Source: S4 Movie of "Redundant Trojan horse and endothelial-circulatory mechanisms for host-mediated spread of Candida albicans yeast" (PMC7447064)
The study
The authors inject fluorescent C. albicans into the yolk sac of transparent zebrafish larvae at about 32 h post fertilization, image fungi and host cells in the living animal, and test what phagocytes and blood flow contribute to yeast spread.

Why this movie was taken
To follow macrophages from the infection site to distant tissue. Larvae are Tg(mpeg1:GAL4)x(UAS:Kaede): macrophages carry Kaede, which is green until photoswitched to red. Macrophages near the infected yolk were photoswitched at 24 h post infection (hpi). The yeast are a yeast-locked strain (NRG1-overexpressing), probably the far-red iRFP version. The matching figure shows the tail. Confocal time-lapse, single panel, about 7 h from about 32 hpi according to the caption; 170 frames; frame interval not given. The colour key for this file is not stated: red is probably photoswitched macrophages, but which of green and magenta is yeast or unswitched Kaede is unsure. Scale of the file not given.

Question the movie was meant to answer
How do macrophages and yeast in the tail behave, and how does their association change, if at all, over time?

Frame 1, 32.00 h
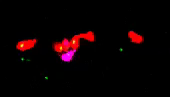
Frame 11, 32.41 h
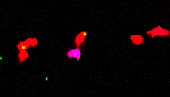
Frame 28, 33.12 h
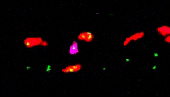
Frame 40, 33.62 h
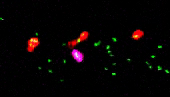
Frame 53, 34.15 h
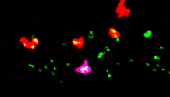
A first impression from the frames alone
Only one clearly unswitched macrophage is seen in seven hours. Seen: one cell strongly carries the third signal throughout the sheets, while roughly four to seven photoswitched macrophages are in view and others come and go. Established: the tail blood-forming tissue normally holds resident macrophages that would not have been switched at the yolk. If the third signal is unswitched Kaede, resident cells are strangely missing. Possible explanations: yolk-derived cells dominate this area, the switching light reached the tail, residents express poorly, or the channel key is wrong. The last would change the reading: if the punctum channel included unswitched Kaede, Kaede-negative bodies could be ordinary unswitched macrophages and part of the rising mixed signal could be new Kaede.

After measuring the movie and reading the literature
The lone magenta cell is the switched macrophage
The puzzle of almost no resident macrophages in the fish tail comes from reading the colour key backwards: the paper's figure labels red cells as ordinary unswitched macrophages and the single magenta cell as the one switched near the infected yolk.

The first reader saw one magenta macrophage among several red ones for seven hours, took red for photoswitched and magenta for unswitched Kaede, and asked where the tail's resident macrophages had gone.

The picture is largely as described. In this one larva, one cell carries a strong third signal in 170 of 170 frames, beside a median of four (two to seven) red bodies at background in that channel. Weaker third signal appears briefly in a cell at the right edge and in a body near the main cell early on, so 'only one' holds for strong signal. In the single companion Kaede movie, S3, the positive cell is not alone: a median of three strong against three red-only.

The identity is reversed. The key under Fig 2C and D reads: green, iRFP Candida; magenta, switched macrophage; red, non-switched macrophage. Panel D labels this cell '#2' in magenta and neighbours #1 and #3 in red. So unswitched cells are not missing: they are the red majority. Fig 2B shows many unswitched trunk and tail macrophages just after switching in three of three example larvae, and a separate study reports macrophages concentrated in the larval tail's blood-forming tissue.

This rests on the printed key. Raw channels and pre-switch images of this fish are unavailable. My one pixel test of the key, whether the magenta component fades relative to red in S3, was mixed: three of six mixed-signal tracks fell and three were flat or rose, so I withdraw it as support. S3's caption and Fig 2C do agree with the key, since the cell called photo-converted is magenta. The punctum channel behaves as yeast: it covers 3% of red-cell area in the first 17 frames and 63% in the last, against 4% for shifted masks.

One modest consequence remains. The two cells shown as apparently releasing yeast in Fig 2D are labelled non-switched; the one switched cell is shown for yeast growth. In the pixels #1 stays near background in the third channel over 170 frames (means 14-21), and #3 was found in 24 of 24 frames around its release time with mean 17.6. The text says only that 'one macrophage' released a yeast. Whether #1 and #3 took up yeast in the tail is untested; they could have left the yolk unswitched. I claim nothing beyond these cells.

Verdict: observation partly right, interpretation not supported, answer printed in Fig 2. Fig 1, S5 Fig and S12 Fig add nothing on this point.

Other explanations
(1) Published key wrong (about 4%): S3's caption and Fig 2C agree with the key; the blue/red test neither supports nor refutes it. (2) Yolk-derived cells dominate the area (about 1%): needs red = switched; against it are the key and Fig 2B. (3) Switching light reached the tail (under 1%): Fig 2B tail cells are unswitched at 0 h in 3 of 3 examples, though not this larva; Methods place the 405 nm scan at the infection site. (4) Residents express poorly (under 1% as the cause): not needed, since red cells are the unswitched ones; some Kaede-negative macrophages cannot be excluded. (5) Punctum channel contains unswitched Kaede (under 3%, overlaps with 1): the key gives iRFP yeast; in frames 1-17 green above 80 fills 3% of red-cell area and 1% of the magenta cell, rising as puncta to 63% and 68%, whereas Kaede normally fills the cell.

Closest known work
PMC7447064 (source, opened): nearest; the same cells, with the lone magenta one labelled switched and red ones non-switched. Nothing new is left in the finding as written. PMC6413720 (opened, passages): nearest other paper; mpeg1:Dendra2 larvae at 72 hpf have a concentration of macrophages in caudal haematopoietic tissue; same expectation of tail residents, but no infection and another photoconvertible protein. PMC6520444 (opened, no match for Kaede or photoswitching): not informative here. PMC3430864 (not opened, abstract only): non-lytic expulsion of C. albicans from macrophages; same kind of release, no switched/unswitched distinction. PMC6746390 (not opened, abstract only): conidia passed from neutrophils to macrophages in zebrafish; different fungi.

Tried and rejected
S3 blue/red decline as support for the key: withdrawn; 3 of 6 mixed-signal automatic tracks fell, 3 were flat or rose, and the hand-tracked 0.44 to 0.16 fall was not reproduced cleanly by the automatic track of that cell. 'Blue never without red': dropped, a magenta lookup table makes it so by construction. S4 blue/red ratio: not used, red saturated. First automatic track of #3 jumped to another cell; a local search then found it in 24 of 24 frames 80-103 with mean B 17.6 (one maximum of 73 not examined) and traced it back to frame 23 with B never above 26.4, though its last position (x about 163) suggests an earlier identity swap. Shifted-mask control for yeast overlap: 63% real against 4% shifted at the end. Crops at release times are consistent with green leaving #3 in frames 87-90 but do not prove expulsion from inside; a convincing release from #1 was not resolved at this scale.

